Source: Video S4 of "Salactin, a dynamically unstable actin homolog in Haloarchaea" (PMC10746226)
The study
The authors identify Salactin in this rod-shaped, salt-loving archaeon, film fluorescently tagged versions in living cells, study the purified protein in vitro, and test what happens to cells when the gene is deleted.

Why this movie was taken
A tag can change how a protein behaves. Here Salactin-HaloTag is made from a plasmid (strong constitutive rpa promoter) in cells whose own salactin gene is deleted, so the tagged protein is the only Salactin (strain hsJZ106). Other movies show tagged Salactin alongside the native copy. Single grey channel: brighter means more labelled Salactin-HaloTag (dye probably JF549, as in the methods). Live cells under an agar pad at 37°C; the caption says near-TIRF, the methods say HiLo illumination. The methods give one image every 30 s for 30 min to 1 h; 121 frames would fit about 1 h, but no clock is printed. Scale bar 4 µm.

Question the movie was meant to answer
Where is Salactin-HaloTag in the cell when it is the only copy, and does its distribution change over time?

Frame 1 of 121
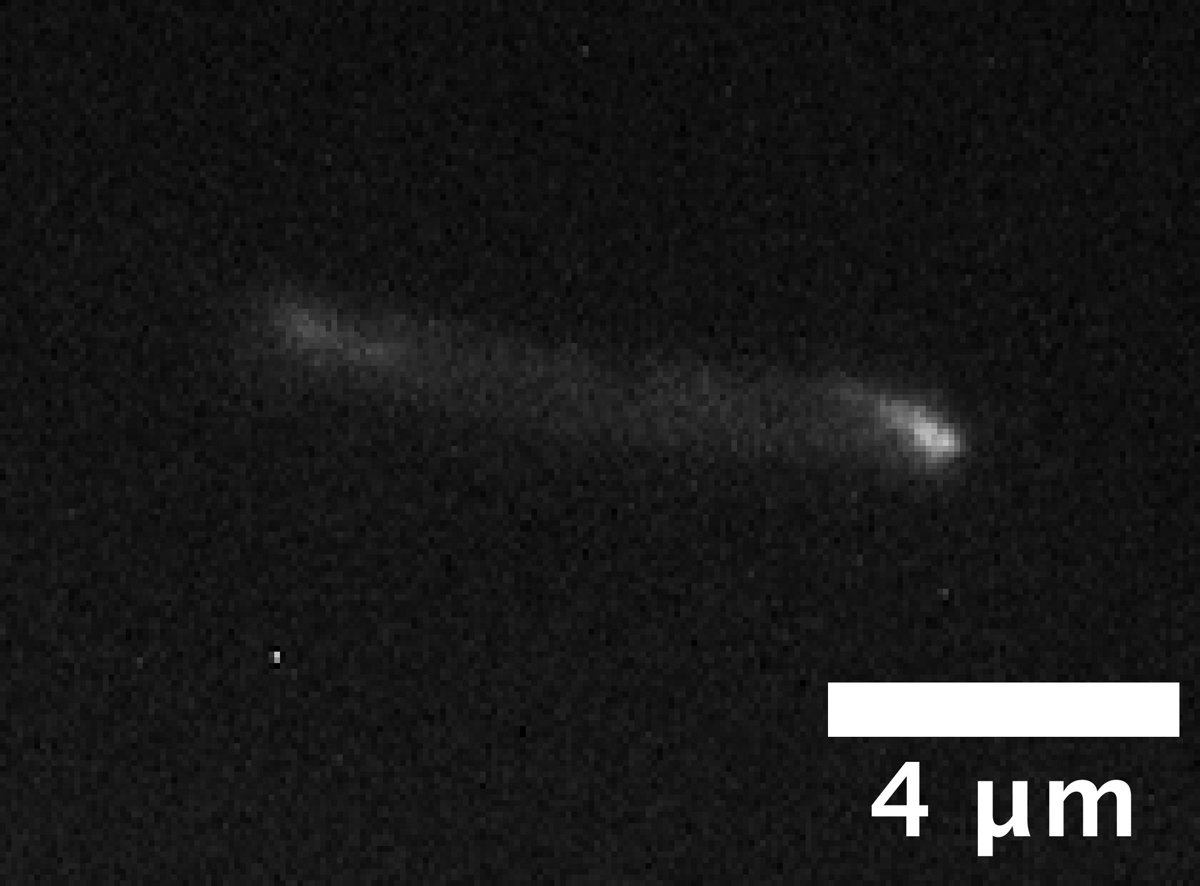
This is a single rod-shaped *Halobacterium salinarum* cell, about 8 µm long, whose only Salactin is the HaloTag fusion. Actin-family proteins bind ATP, assemble into filaments and hydrolyse the nucleotide after assembly, so subunits usually exchange between a diffusible pool and polymer. Some bacterial relatives, such as ParM, grow steadily and then collapse abruptly (dynamic instability). The movie probes whether tagged Salactin, with no native copy to co-assemble with, still finds its place and still turns over.

At the start, Salactin is unevenly shared along the cell. It is most concentrated at one pole, in a tapering streak about 1–1.5 µm long that is brightest at the tip and thins toward the cell body. A dimmer streak of similar length lies near the opposite pole. The elongated shapes suggest filaments or bundles rooted at the poles, although one frame at this resolution cannot exclude protein clustered along the membrane. Weak, diffuse signal through the midcell is probably unassembled subunits, perhaps with short or out-of-focus polymer.

The unequal poles may reflect different amounts of polymer, but the thin illuminated layer would also dim an end tilted away from the glass. Whether either structure grows or shrinks must come from later frames.

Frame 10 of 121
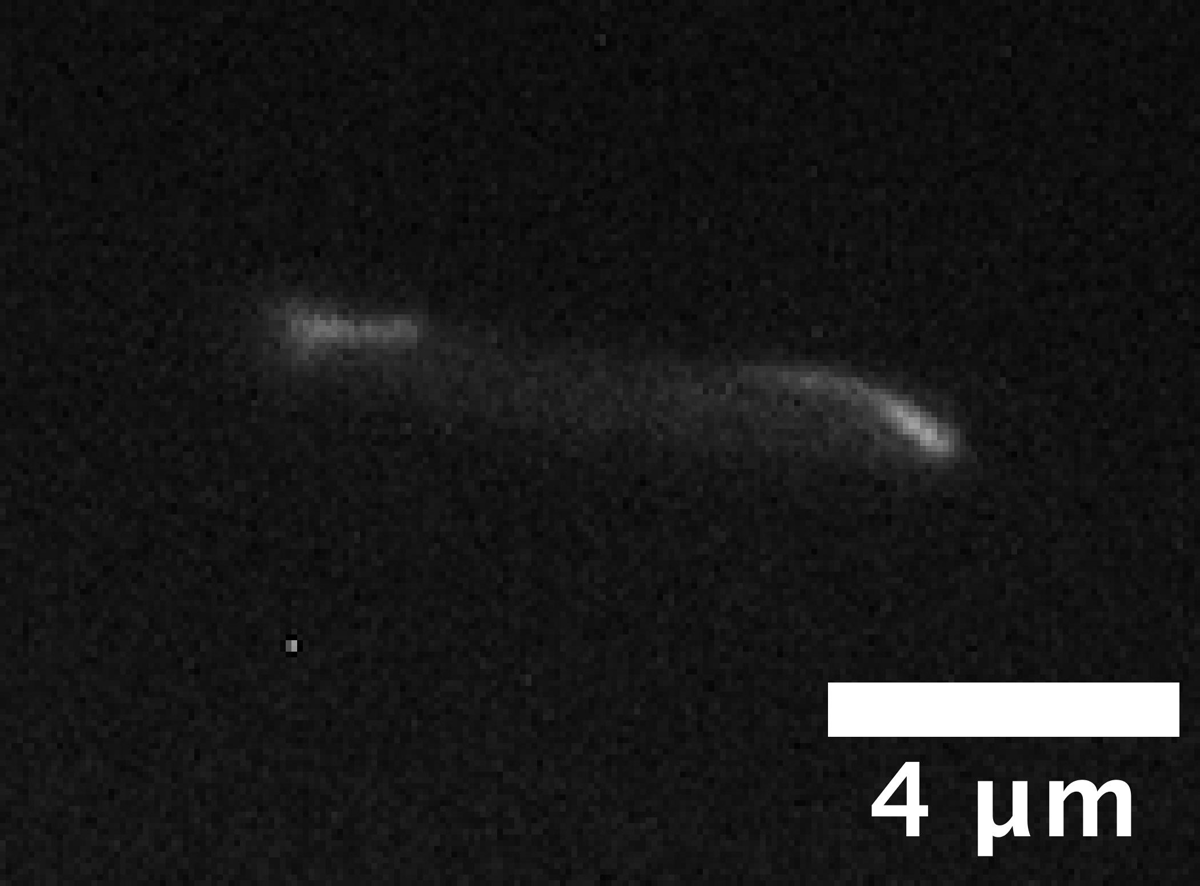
Salactin is assembling at both poles, and the structures lengthen toward midcell while their outer ends stay at the cell tips. At the brighter pole, the streak extends fairly steadily from about 1.5 to 2.6 µm, becoming a thin curve along one side of the cell. The opposite pole first loses length: within one frame its streak drops from about 1.5 to 1 µm while midcell haze rises slightly. It then grows steadily to a sharp line of about 1.7 µm. These shapes now favour filaments or bundles over membrane clusters.

If frames are 30 s apart, both poles gain about 0.2 µm per minute. Subunits probably come from the diffuse pool: midcell haze falls by roughly a fifth as the filaments lengthen. The summed signal of the cell does not fall, so bleaching is an unlikely cause. The pole-to-midcell taper may mean that fewer filaments reach the inner end. The movie cannot show whether subunits add there or at the pole, and filaments moving into the illuminated layer could account for some of the gain. The brighter pole's filament has not collapsed yet, and tagged Salactin can evidently polymerize without a native copy.

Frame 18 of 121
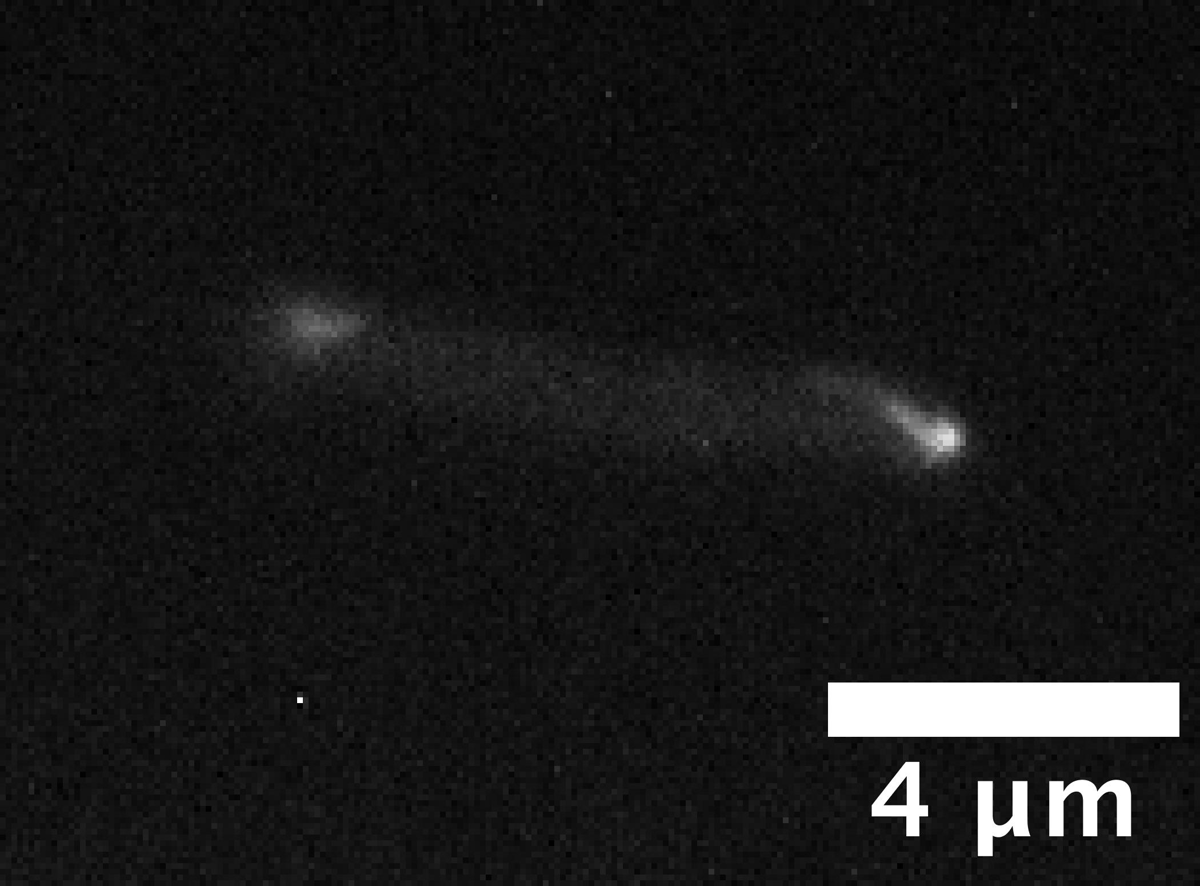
Both polar Salactin filaments have now shortened abruptly, at different times. The dimmer one goes first: its sharp 1.7 µm line shrinks to a faint polar patch of about 0.8 µm within one frame, and the patch then brightens and extends to roughly 1 µm, probably early regrowth. Meanwhile the brighter filament keeps extending to about 3.2 µm, then loses about half its length within a single frame. A short streak of about 1.5 µm remains, brightening at its polar tip and lengthening slightly again.

At 30 s per frame, the longer filament retracts at 3 µm per minute or more, at least ten times faster than it grew. Slow growth followed by sudden shortening suggests ParM-like dynamic instability, perhaps triggered when ATP hydrolysis outpaces addition of new ATP-bound subunits, though nothing here reports nucleotide. The pole-proximal part survives while the inner part disappears, favouring loss from the midcell-facing end.

The released subunits can be followed. As the long filament collapses, haze at midcell and beyond it rises by more than a third while total Salactin signal stays level, which simple blurring would not do. One frame later the haze has fallen and the pole is brighter, so subunits are probably recaptured within about a minute. The staggered timing argues against a cell-wide trigger.

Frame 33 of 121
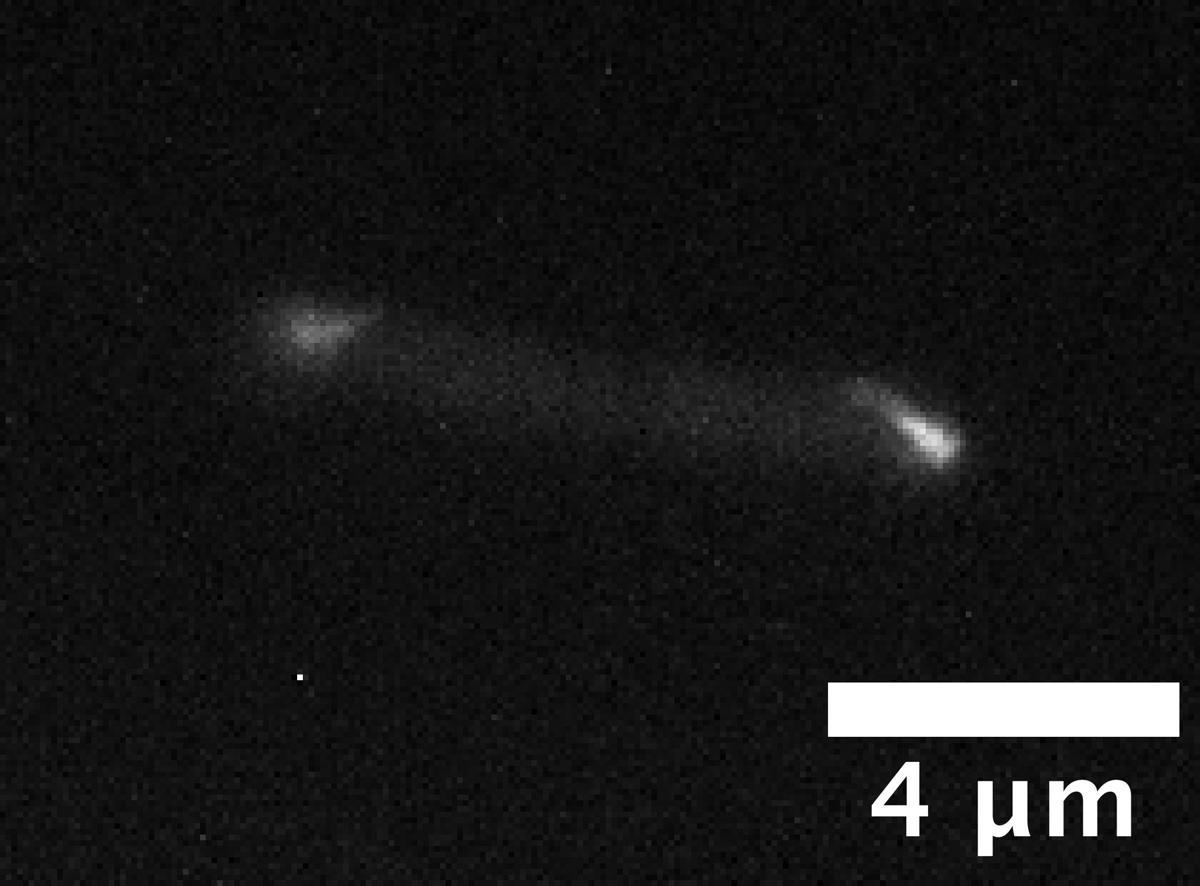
Salactin keeps assembling and collapsing at both poles, without regrowing the earlier long filament. At the brighter pole, the thin inner tail left after the retraction extends to about 2 µm and is then lost within one frame. Salactin concentrates into a short, thick rod whose tip becomes the brightest seen so far, then thins to about 1.2 µm. A faint inner tip later extends from it to about 1.5 µm, a small gain that could partly be the filament tilting into the illuminated layer.

The opposite pole behaves independently. Its streak dims but goes on lengthening, from about 1.0 to 1.5 µm, and then disappears within one frame to leave a compact focus of about 0.8 µm. This is a second full growth-and-collapse cycle for that pole. The focus roughly doubles in brightness within about four frames and extends to 1.4 µm, then shortens to about 1.1 µm. Bleaching cannot explain that recovery, so Salactin probably reassembles there, or the brightest part moves back into focus.

Both structures return in the same places, suggesting that each pole keeps a stable seed or an anchoring factor, although neither can be identified here. Midcell stays weak and diffuse, with no distinct filaments away from the poles.

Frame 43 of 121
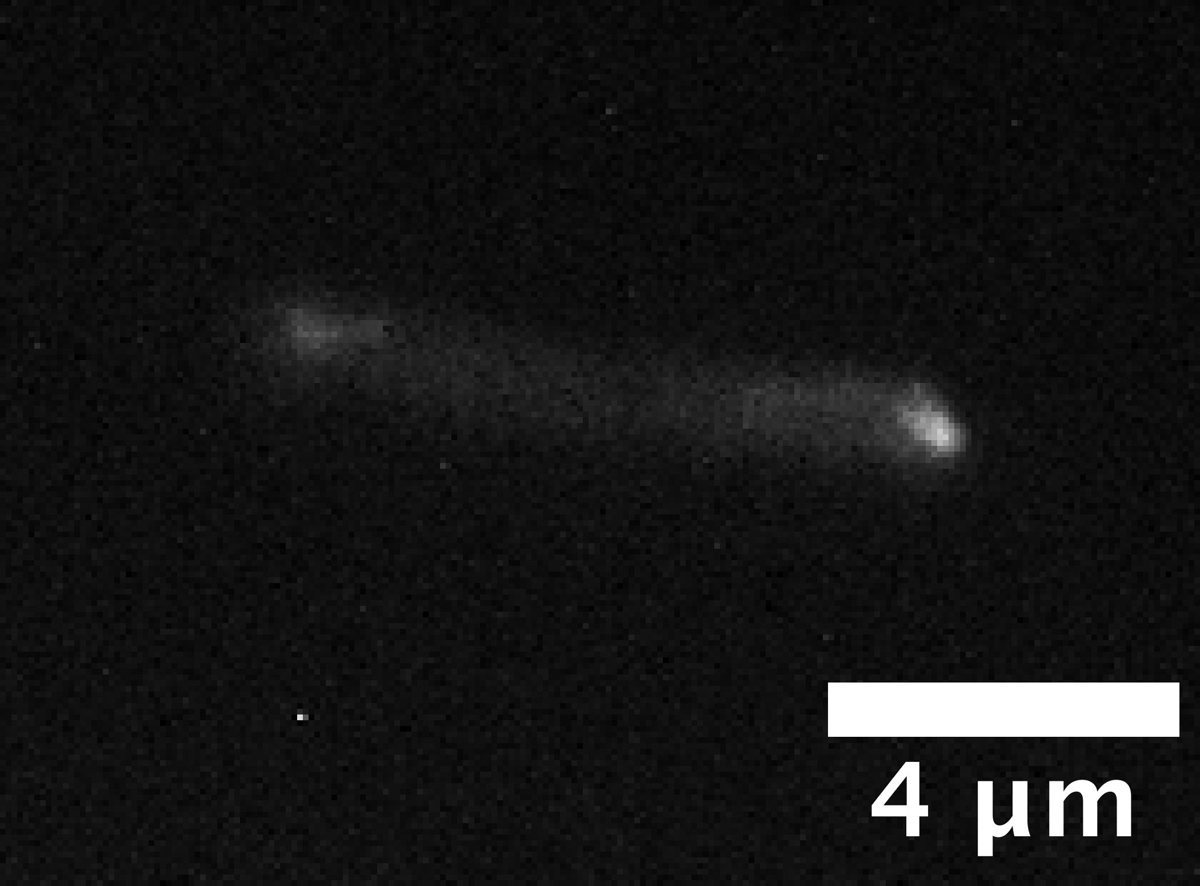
The brighter pole's Salactin builds a second long filament, so its first growth was not a one-off. The rod first shortens to a compact patch of about 1 µm or slightly more. A thin filament then regrows along the same side of the cell to about 2.7 µm. At 30 s per frame it extends at roughly 0.3 µm per minute, a little faster than before. In the last frame the inner part loses its sharp edge and spreads into a local band of haze where the filament had been. Signal still reaches about 2.6 µm from the pole, and free subunits should spread along the cell within seconds. The filament has therefore more likely blurred or moved out of focus than collapsed.

The opposite pole does collapse. Its streak, about 1.2 µm at first, drops within one frame to a focus of about 0.8 µm, then fades to a faint patch during the other pole's regrowth. It begins to extend again, to about 1.2 µm, by the end. When it is weakest, the brighter pole holds about three times as much Salactin, its largest share of the movie so far. The poles may compete for subunits, but cell tilt could mimic this, and one episode cannot decide.

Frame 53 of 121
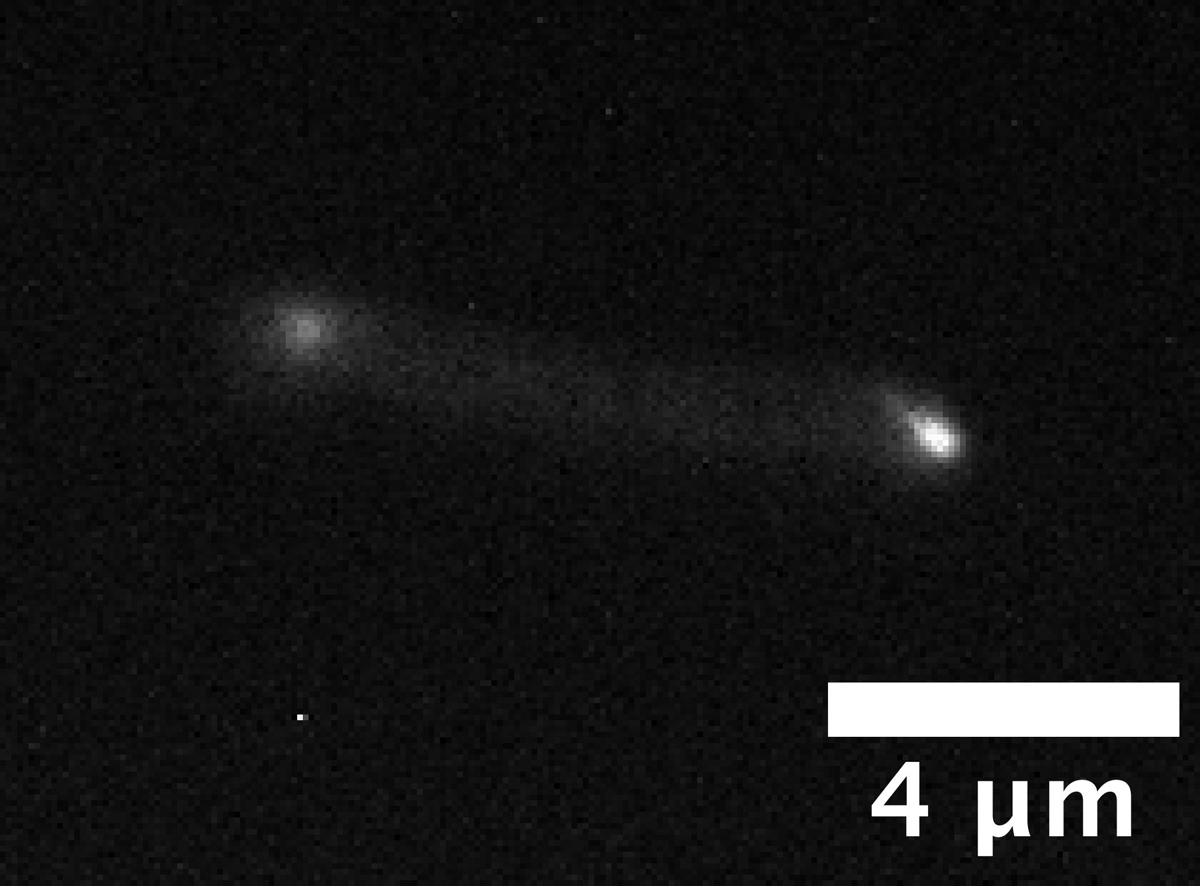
The brighter pole's long Salactin filament finishes growing and then collapses, after which Salactin concentrates into compact structures at both poles. The filament sharpens again and reaches about 3.1 µm, continuing the earlier extension. Within one frame it then falls to about 1.5 µm, at least 3 µm per minute at 30 s per frame, as fast as this pole's first collapse. The polar part becomes a short hook, then a rod of about 1 µm over the next few frames.

Haze rises along both halves of the cell by about a fifth in the frame of the collapse, as freed subunits should, then declines over the following frames. The polar tip brightens as it falls, consistent with recapture on short new polymer.

The opposite pole's faint line, about 1.3 µm long, also shortens, two frames before the brighter pole's collapse. It stays faint and short, briefly extends again, then rounds into a clearer, brighter focus by the end. Both poles gaining together late on fits poorly with simple competition or cell tilt, though a focus shift could contribute.

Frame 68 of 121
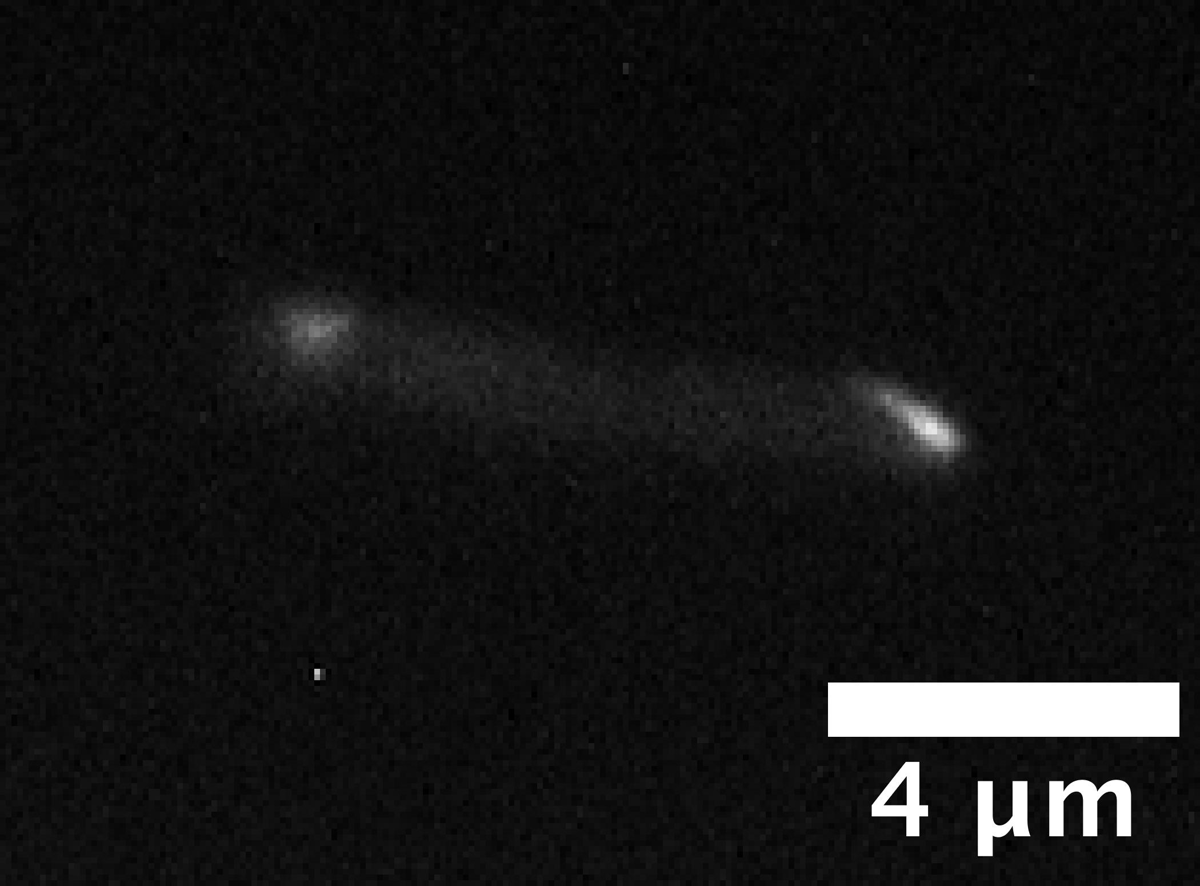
Both poles keep assembling and losing short Salactin polymer, without rebuilding a filament as long as before. At the brighter pole, the compact patch becomes a straight rod of about 1.2 µm; because the patch dims as the rod sharpens, some of this may be rearrangement or a bundle turning into view. The opposite focus extends to about 1.4 µm over roughly seven frames, then falls to a focus of about 0.8 µm within one, again slow growth and abrupt loss.

The brighter pole's rod then fades to a dim hook while haze rises in the adjacent half of the cell, probably released subunits or short fragments. The haze does not rise to the same degree beyond midcell, so exchange between the halves may be slow, or the material may be polymer out of focus. The far focus brightens around the same time, perhaps by capturing some subunits. Three frames later, the haze has fallen and the rod is sharp and brighter, at about 1.3 µm. That recovery rules out bleaching as the cause of the dip and supports a persistent polar nucleation or anchoring site. Frequent early shortening may be what keeps these filaments short.

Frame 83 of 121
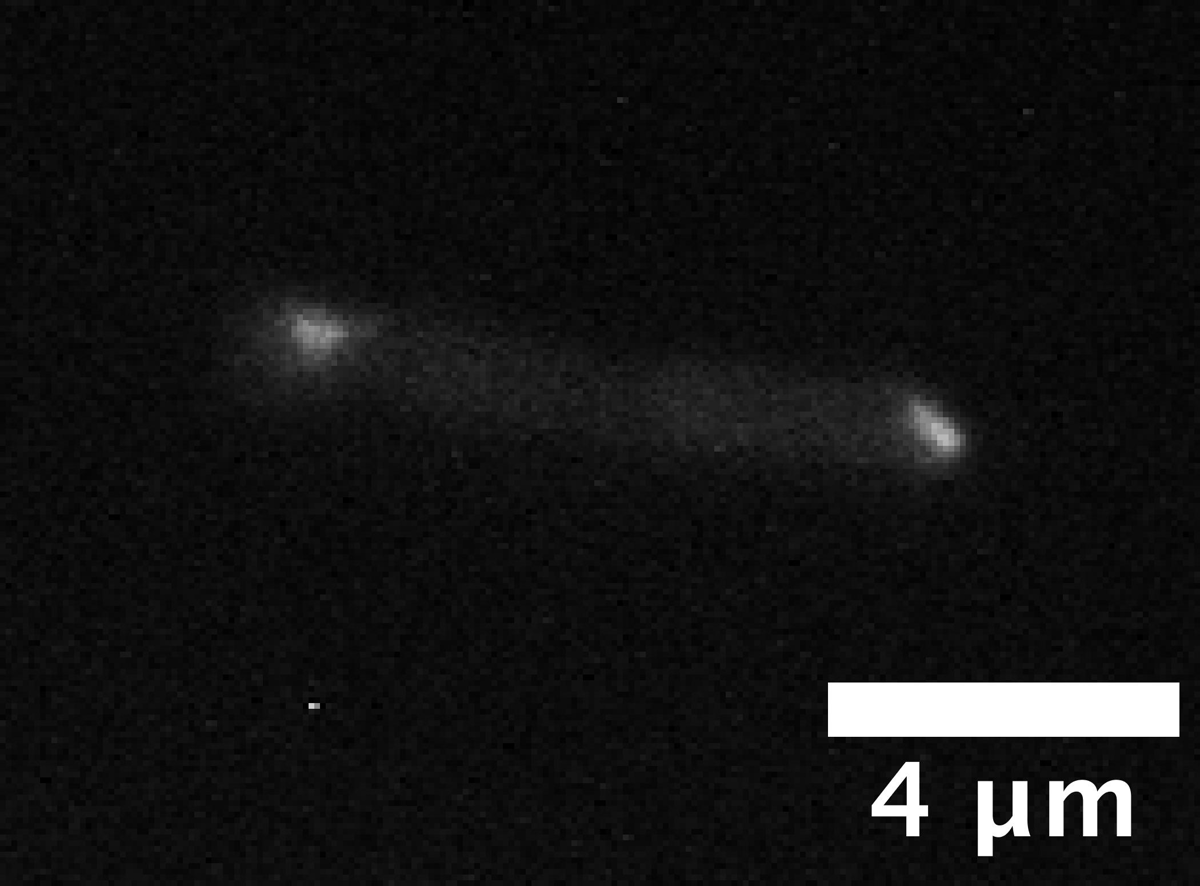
Salactin at both poles goes through another round of slow extension and rapid loss, and this time the two ends shorten at nearly the same moment. The opposite pole's focus sends out a thin filament that grows from about 0.9 to 1.6 µm in six frames, roughly 0.2 µm per minute at 30 s per frame. The filament then stops gaining and stays faintly visible near this length for a few more frames. The brighter pole's rod first drops to just over 1 µm, then gains a faint curved inner tip, reaching about 1.5 µm.

Midway through, both poles dim together and haze rises by about a quarter or more, most persistently in the opposite pole's half of the cell. Within a few frames both inner tips vanish, leaving about 1 µm or less at each pole. The haze then drops and the opposite focus recovers its brightness. Blur alone would not raise the haze, so both ends have probably released subunits into a shared pool and then recaptured them. The near-coincidence may be chance, or a shared fall in ATP-bound subunits may have destabilized both ends. Again the pole-proximal Salactin survives, as expected if it is anchored or stabilized there, and the opposite pole is starting to extend once more.

